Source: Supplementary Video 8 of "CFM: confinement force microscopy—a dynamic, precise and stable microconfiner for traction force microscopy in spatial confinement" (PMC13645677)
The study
The authors build a device that holds live samples between two polyacrylamide (PAA) gels at an adjustable spacing, and use fluorescent beads in the gels to measure forces. Most experiments use single cells; some test other samples.

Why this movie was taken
It is a proof-of-concept use on a whole, living Drosophila embryo in early development. The fly line is sqhAX3; sqh-Sqh-GFP. Green is Squash-GFP (myosin II); red is fluorescent beads in the PAA gel. The large panel is the top view (xy), the right panel a side view (yz, with z pointing left, so the gel lies at the right) and the bottom panel a side view (xz, gel below). Dechorionated embryos were placed on uncoated gel under Halocarbon 700 oil and imaged by spinning-disk microscopy with a 20x objective at 25 °C. Scale bar 100 µm. The printed clock is in hours from the start of imaging; the frame interval, gel stiffness and gel spacing are not given here, and no top gel is identified in the frames.

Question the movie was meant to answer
How, if at all, do the myosin II signal, the embryo and the adjoining gel surface change over time during early development?

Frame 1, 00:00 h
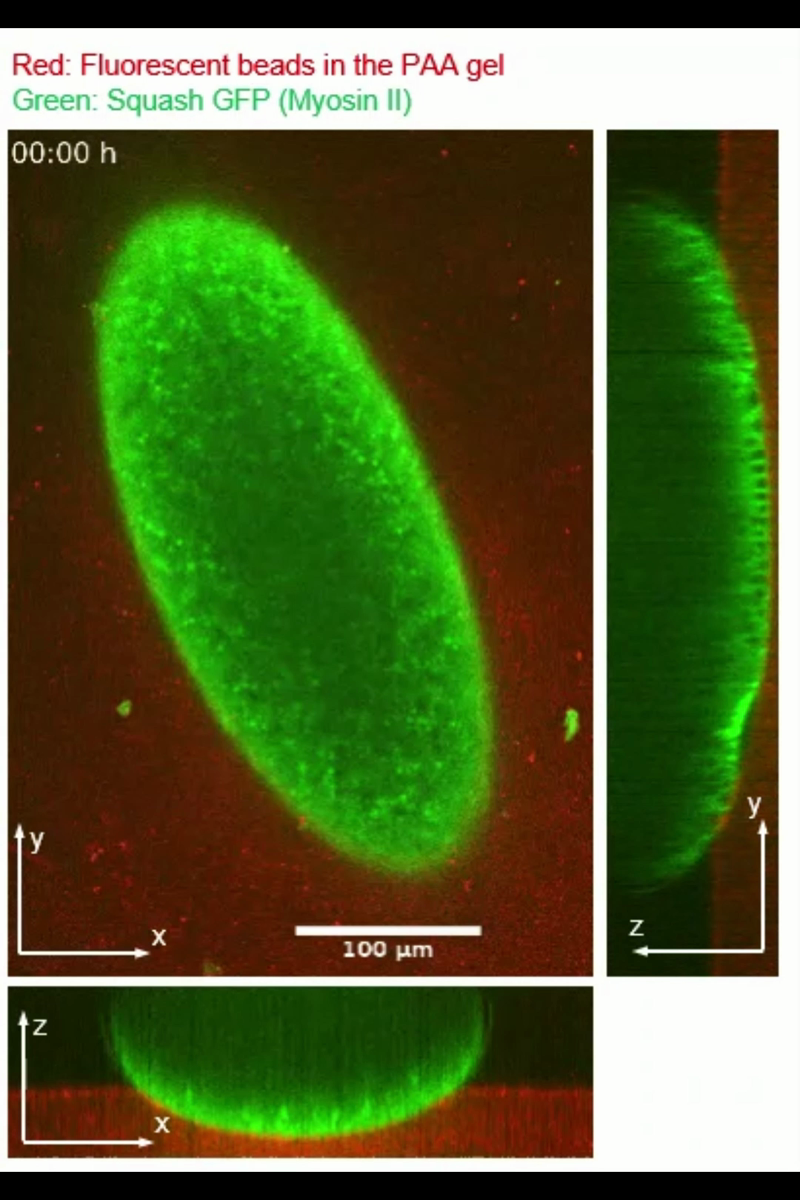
The system is a living Drosophila embryo resting on a soft, bead-filled gel. In the sqhAX3 background, Squash-GFP replaces the missing myosin II regulatory light chain, so its signal reports where the motor is, though not how hard it pulls. Early fly embryos divide their nuclei in a shared cytoplasm, then cellularise: membranes grow inward between the nuclei around a yolk core, with actomyosin at their leading edges. Myosin later drives the folding and cell rearrangements of gastrulation. Dechorionation normally leaves the vitelline membrane in place, so embryonic forces would probably reach the gel through that shell.

Myosin is now concentrated in a peripheral layer around a dim, presumably yolk-rich interior, with bright puncta along the layer's inner side. The top view and the xz section show no cell outlines, furrows or folds, so the embryo is probably a syncytium that has not begun to cellularise. The yz section disagrees: it shows regular dark gaps and a bright, indented patch toward one end, which nothing in the other two views matches. It may belong to another time point, so I would not stage the embryo from it.

The embryo already sits in a smooth hollow, about 26 µm below the free gel surface in xz, so contact, and perhaps confinement, deforms the gel from the start. The test is whether that hollow changes as myosin reorganises.

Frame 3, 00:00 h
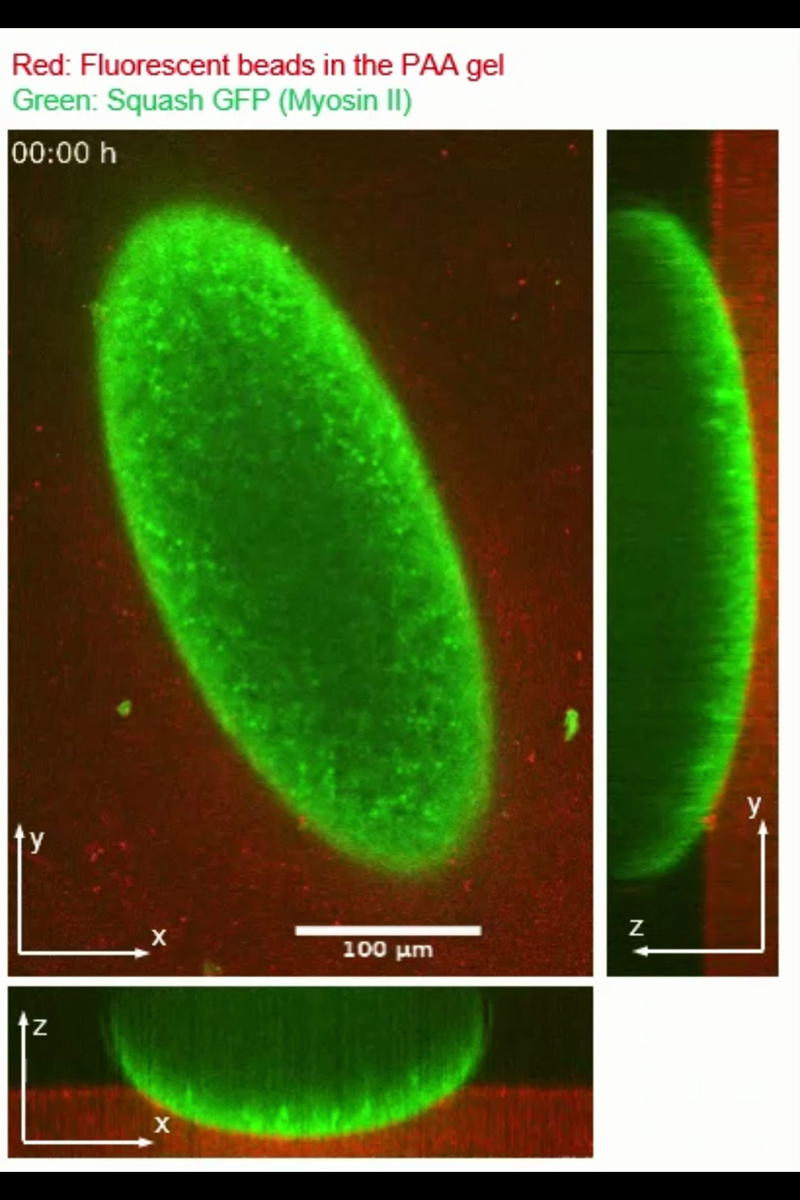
The embryo did not visibly develop over this interval: the clock still reads 00:00 h, and the myosin pattern is unchanged in the top view and in the xz section. Only the yz section differs, and there the gel edge shifts along with the embryo, so that panel switched to another time point rather than showing myosin reorganise.

All three views now agree. The yz section shows a smooth, continuous peripheral myosin layer with a ragged inner edge and no resolved cell array or fold. That fits a syncytial blastoderm, with cortical myosin around the yolk. The nuclei themselves are not visible, so the cycle cannot be read from this time point.

The gel remains smoothly hollowed beneath the embryo in both sections, so this is the baseline for judging later deformation.

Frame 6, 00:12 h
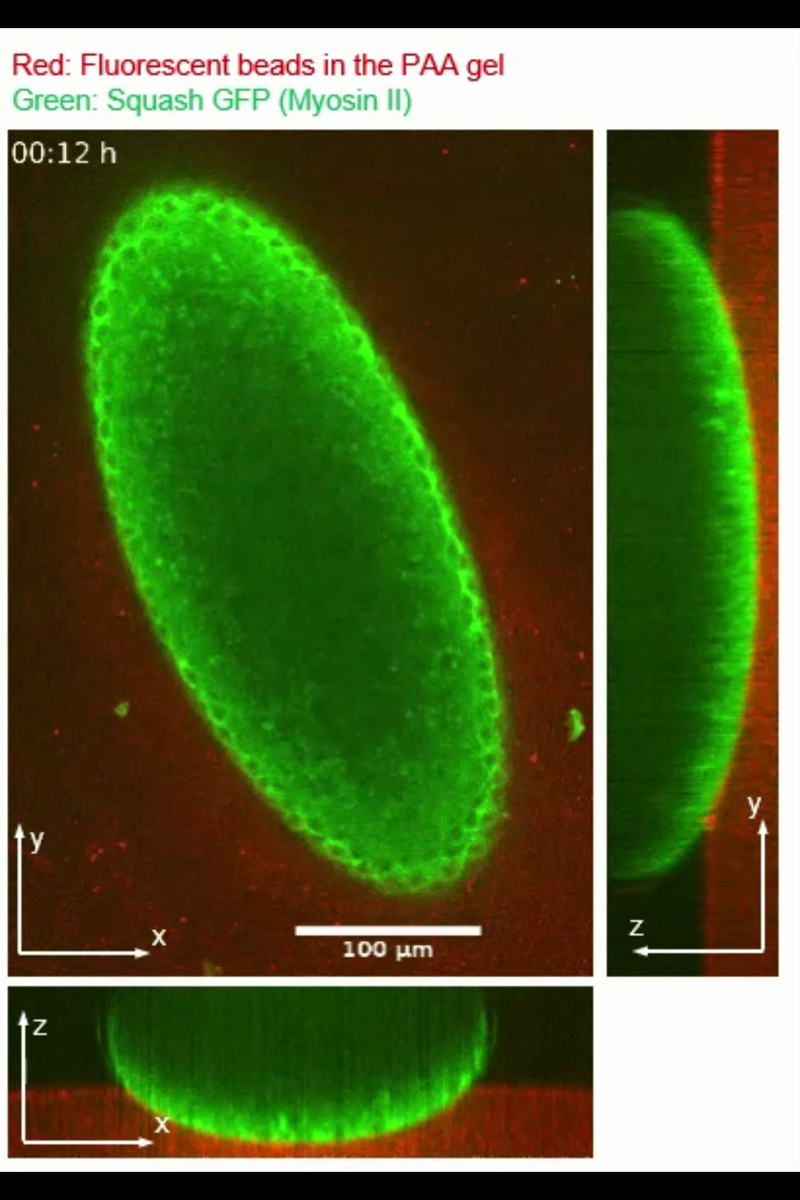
The embryo now shows an ordered, probably syncytial, blastoderm. A single row of round, myosin-poor compartments, each outlined by Squash-GFP, lies just beneath much of the surface, where the signal was a nearly uniform band. These are probably nuclei with their surrounding cytoplasm, displacing or excluding myosin. Their spacing, roughly 13 µm, is about twice the 6.6 µm I calculate, assuming hexagonal packing, from the nuclear density reported after the last synchronous division [PMC5374399]. A fourfold lower density means two divisions remain, so this is probably cycle 12. Nuclei normally reach the surface by cycle 10 [PMC3616919], so they had probably been at the cortex before imaging began and were hidden at 00:00 h, perhaps by mitosis or by the plane of the cut. I see no ingrowing furrows or fold.

The inner puncta have faded and the outline has widened. In xz the embryo reaches 3-4 µm deeper and the gel hollow follows it, while the free gel surface stays put, suggesting settling or swelling rather than myosin-driven pushing. A sinking embryo would also be cut nearer its equator at a fixed focus, so some of the nuclei may simply have come into view. The yz section looks unchanged, so it cannot corroborate the deepening.

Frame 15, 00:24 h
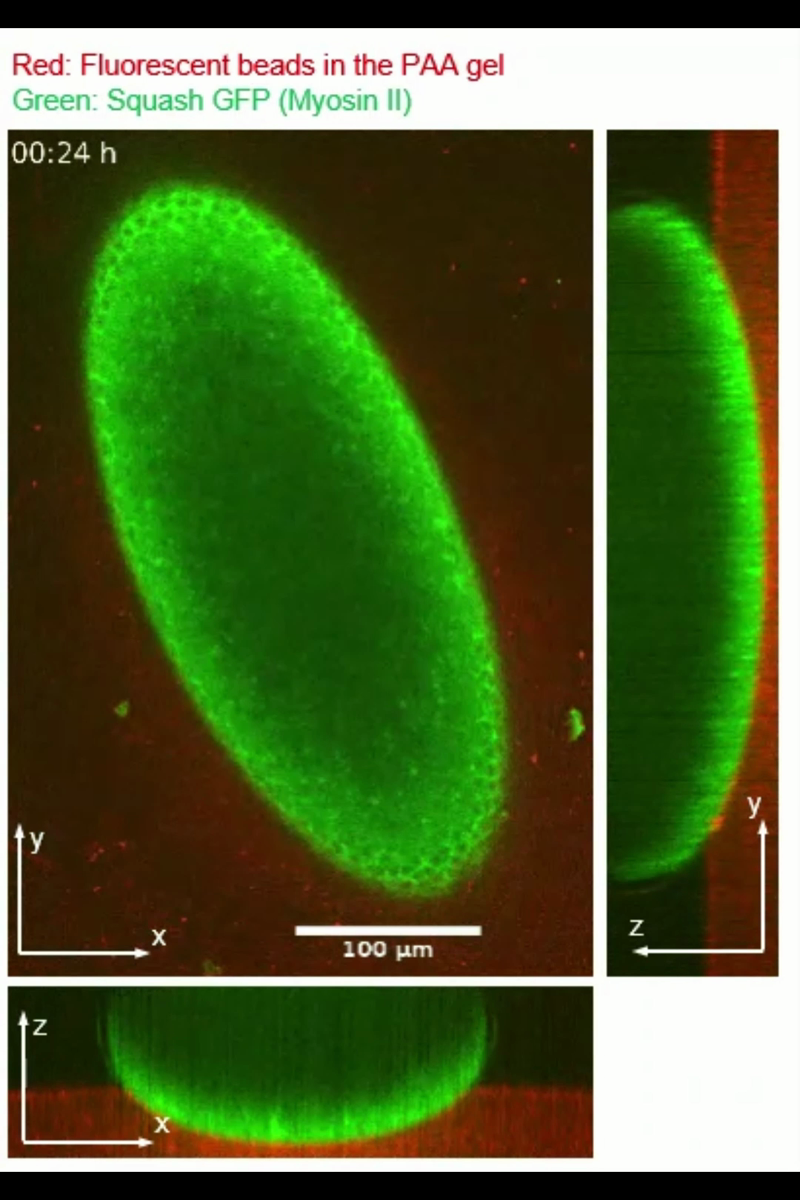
The embryo has probably just completed one nuclear division, from about cycle 12 to 13, while still syncytial. Near both poles, the single row of large, myosin-outlined compartments has given way to two or three rows of smaller, tighter ones, roughly 8-9 µm apart instead of 13. One division should shorten spacing by about 1.4-fold, to roughly 9 µm, and late syncytial cycles last some 10-20 minutes at 25 °C, so both the spacing and the rate fit. Their small size suits newly formed daughter nuclei. No dividing nuclei are caught, however, and an oblique cut through the curved surface may compress the rows.

Along the flanks, Squash-GFP is now a broader, more diffuse band with few distinct outlines. Syncytial divisions are known to sweep in from the poles [PMC3616919], so the flanks may be slightly earlier in the cycle, with cortical myosin low around mitosis; or the smaller compartments may simply be unresolved here. I see no ingrowing furrows.

The yz section now shows the few-micrometre deepening, which supports my earlier xz reading that the embryo settled or swelled; that panel lags. The xz hollow has not deepened further, so this reorganisation brings no visible additional push on the gel.

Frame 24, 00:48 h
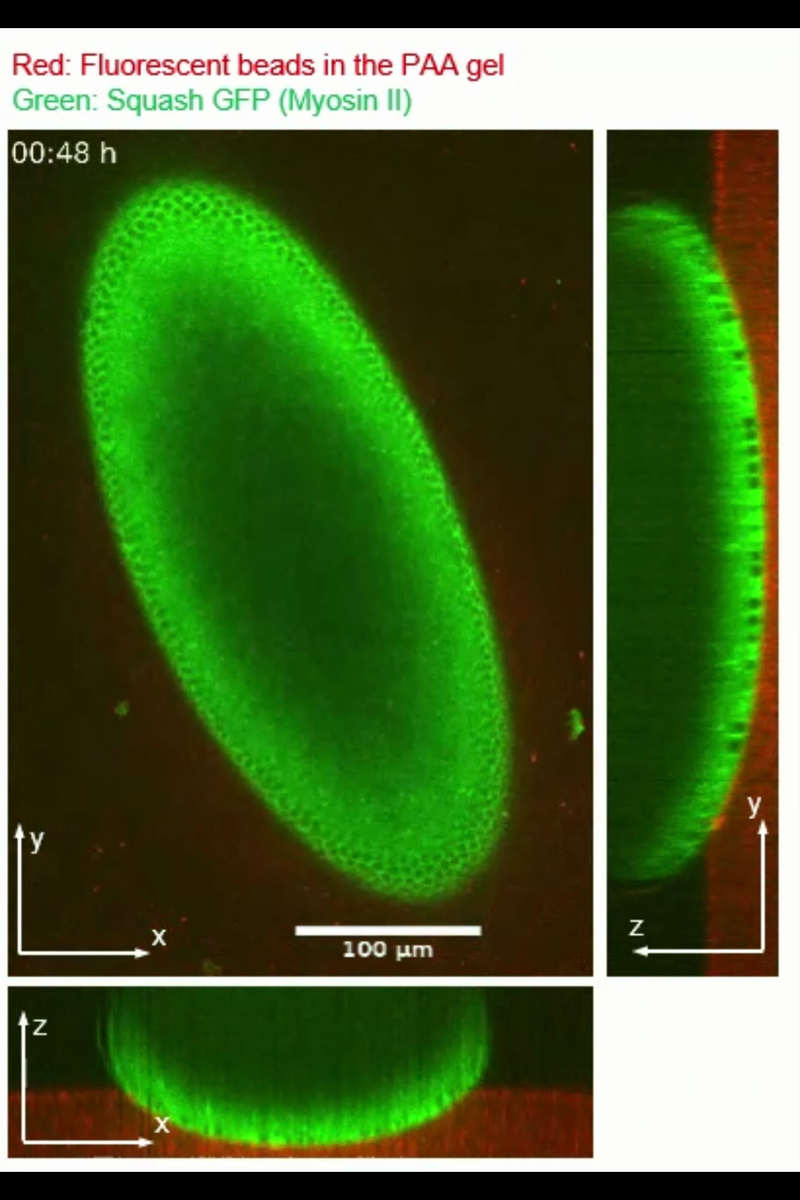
The blastoderm has completed another apparently synchronous nuclear cycle. By 00:36 h, round, myosin-poor compartments about 10 µm apart lined the whole surface. They have now been replaced by several rows of small ones about 7-8 µm apart, close to the 1.4-fold tightening expected from one division, though I see no nuclei dividing. This spacing suits cycle 14, when the embryo pauses and cellularises, but I cannot resolve ingrowing furrows or a myosin front. The embryo is probably still syncytial.

The series 13, 10 and 7-8 µm fits cycles 12, 13 and 14 in order. The small compartments at 00:24 h therefore probably belonged to the same cycle 13 array as those at 00:36 h: the spacing differs little, and nuclei are known to grow fast in the first minutes after mitosis, as shown for cycle 14 [PMC5374399]. The small compartments seen now would likewise be freshly divided nuclei.

The peripheral myosin layer is now smoother and better separated from the interior, and the inner puncta have faded, consistent with yolk-poor cytoplasm accumulating at the cortex. The yz section still shows the earlier, wider gaps, so it lags again. The gel hollow hardly changes, so nuclear cycling deforms the gel little, if at all.

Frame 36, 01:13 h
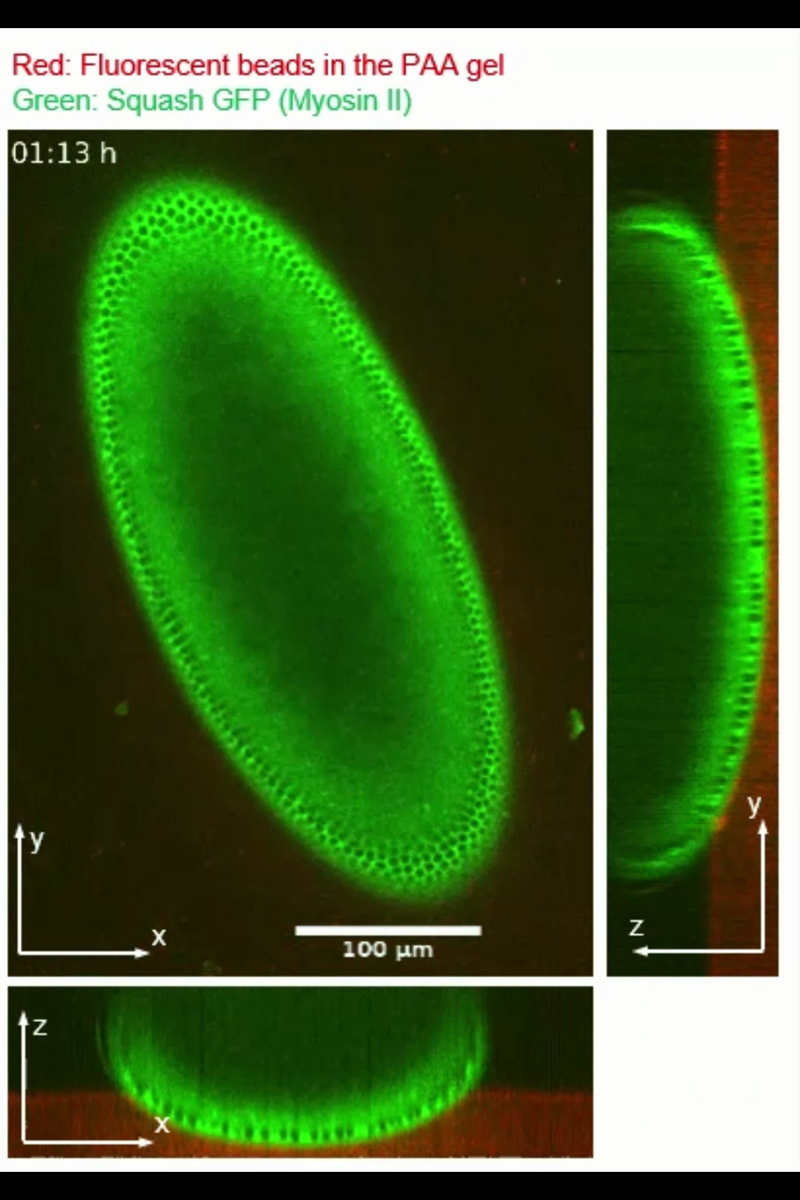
The embryo has stopped dividing its nuclei and has probably entered the long cycle 14 interphase, when cellularisation begins. The myosin-poor compartments keep their roughly 7 µm spacing for 25 minutes, longer than the interval between the earlier changes in the array. Both side sections now show the finer array along the gel-facing side, which supports the division I inferred at 00:48 h.

The compartments have also become darker and more sharply outlined, first visibly by 01:01 h and more strongly now. They form a regular layer beneath a thin, dimmer outer rim, so the nuclei probably sit deeper as clear cytoplasm gathers above them. Squash-GFP between them could be cortical myosin entering early furrows, or cytoplasmic myosin excluded from nuclei; at this resolution I cannot separate the two. No distinct myosin front lies below the nuclei, so cellularisation is at most early.

The gel hollow stays essentially unchanged, so this ordering of the cortex produces no visible net push.

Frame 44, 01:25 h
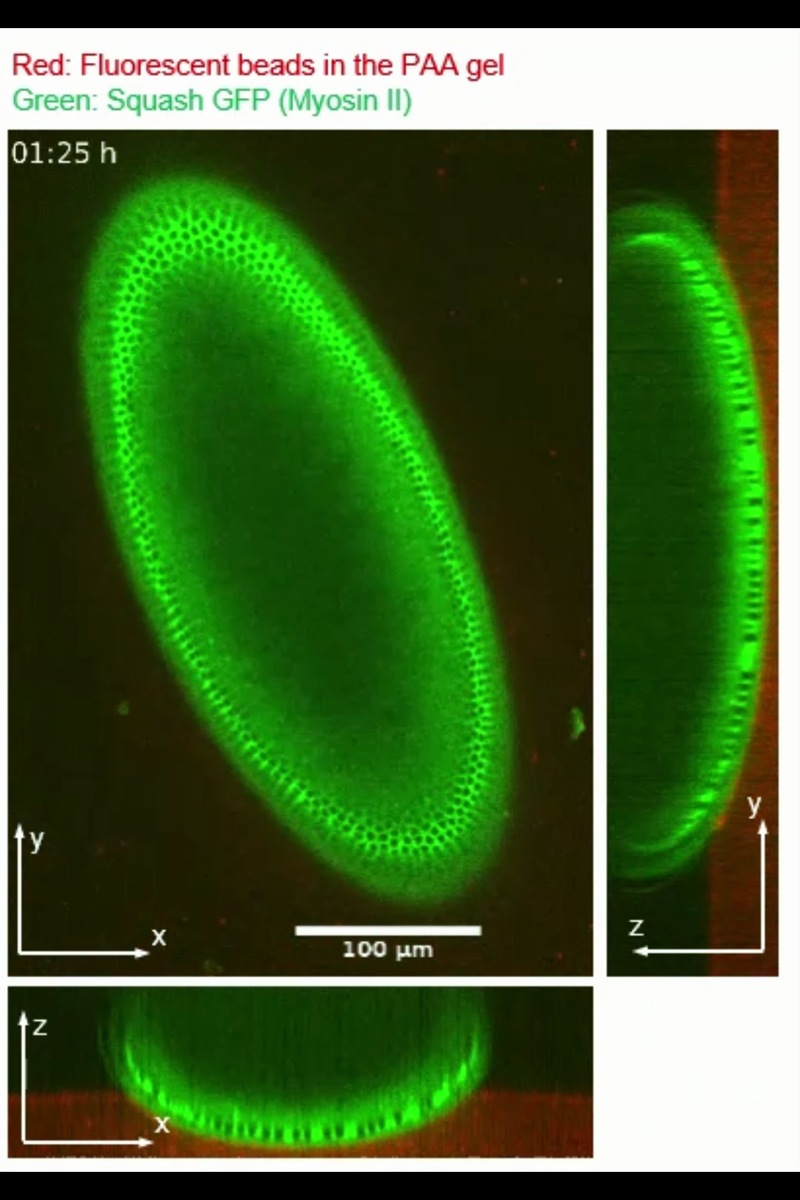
The embryo is probably cellularising now: Squash-GFP has gathered into a brighter honeycomb 6-9 µm further in along the flanks, about 15-20 µm below the surface in this cut, leaving a wider, dim rim outside it. In other work, myosin II concentrates at the tips of the ingrowing furrows, linking into a hexagonal actomyosin network around the nuclei [PMC4958320]. Faint radial lines cross the dim rim near one pole, as expected if lateral membranes now lie behind an advancing front. The layer also moves inward at the poles in yz, while the embryo outline stays put, so refocusing or drift is unlikely.

The dark gaps look longer radially on the gel-facing side, so nuclear elongation and basal movement probably contribute. I still cannot separate furrow-tip myosin from myosin excluded by nuclei, and an oblique cut may exaggerate the depth. The diffuse signal inside the honeycomb has narrowed, perhaps through recruitment to it or yolk clearance.

The gel hollow barely changes, so this inward reorganisation produces no visible net push.

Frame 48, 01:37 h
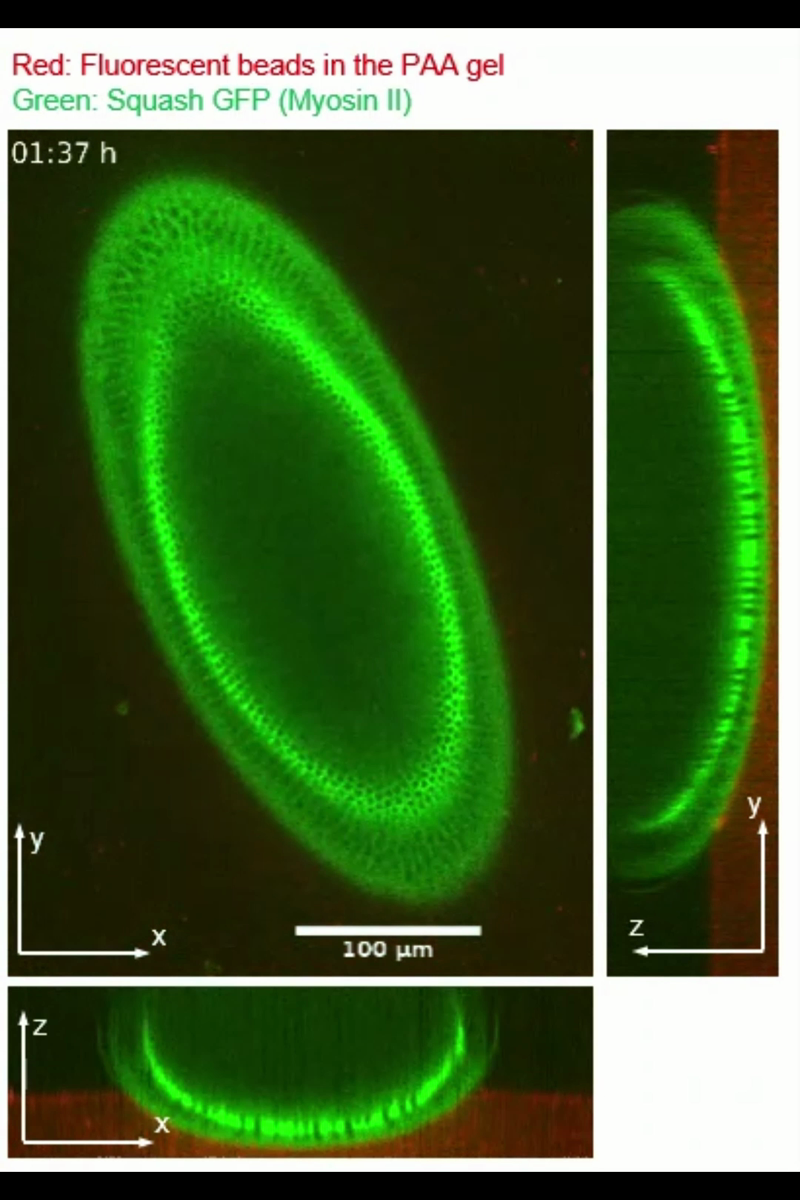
The embryo is now well into cellularisation, with the myosin front probably sitting basal to the nuclei. In 12 minutes the Squash-GFP honeycomb moved another 10-20 µm inward along the flanks, and all three views show it pulling away from an unchanged embryo outline. The shallow, oblique top-view cut inflates that distance, but the true advance probably fits the fast phase known from other work, roughly 1 µm/min.

Behind the front, the rim contains radially elongated, myosin-poor compartments with faint walls, probably columnar cells and their nuclei. This favours furrow-tip myosin over mere exclusion by nuclei, the ambiguity I left at 01:25 h. The honeycomb openings have also become smaller. The array crowds as it moves toward a smaller circumference, but the actomyosin rings may also be starting to constrict. The diffuse signal inside the front has narrowed further, perhaps by recruitment.

The gel hollow holds its shape, so this work probably stays inside the embryo, drawing in membrane without measurable outward push.

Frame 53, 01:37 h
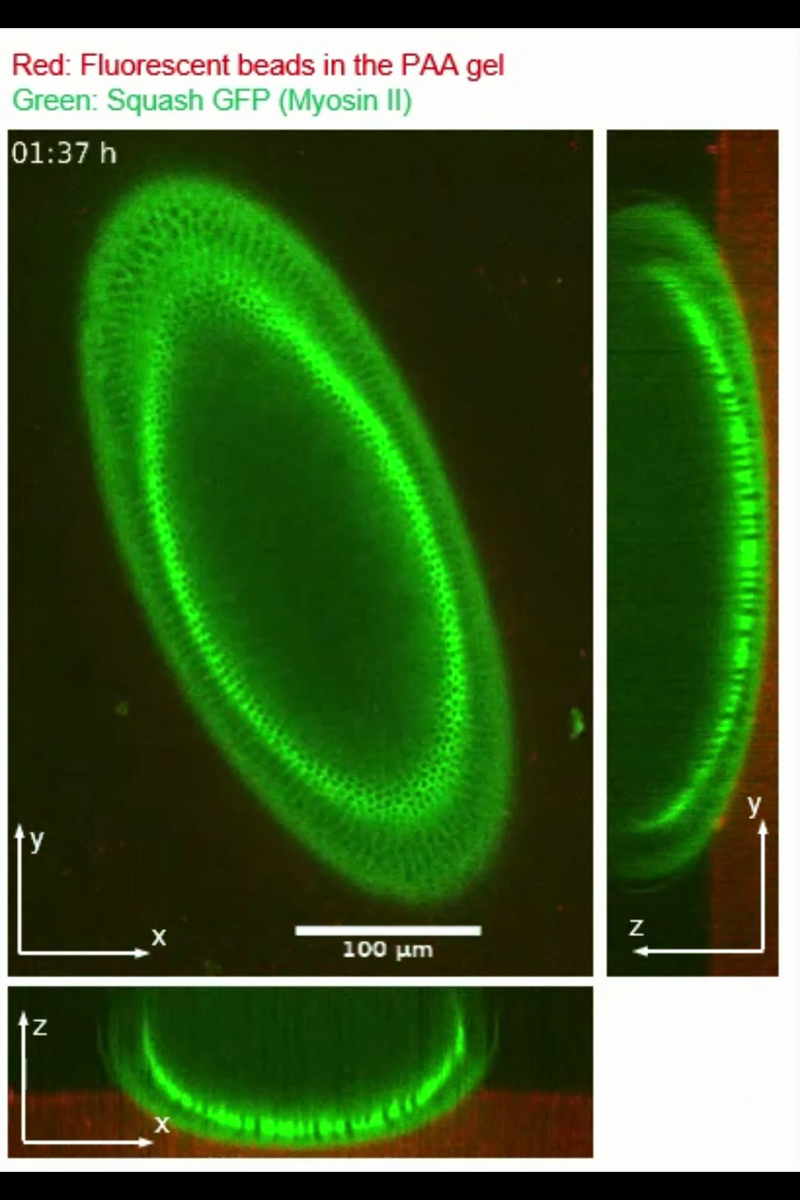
The embryo shows no visible progress, and none is expected, because the clock still reads 01:37 h and this is the same time point held. The myosin front, the faintly walled compartments behind it and the gel hollow keep their positions in all three views. The stillness therefore says nothing about whether furrow ingrowth has paused.

The held view does show that the Squash-GFP honeycomb is continuous around the whole sectioned circumference, with no gap or local fold. This fits furrows advancing together over the blastoderm, and I see no sign yet of gastrulation, when other work shows myosin building up at the apical, outward-facing side of ventral cells.

My suggestion at 01:37 h that the rings may be starting to constrict remains a guess: one time point cannot separate contraction from crowding or the oblique cut.

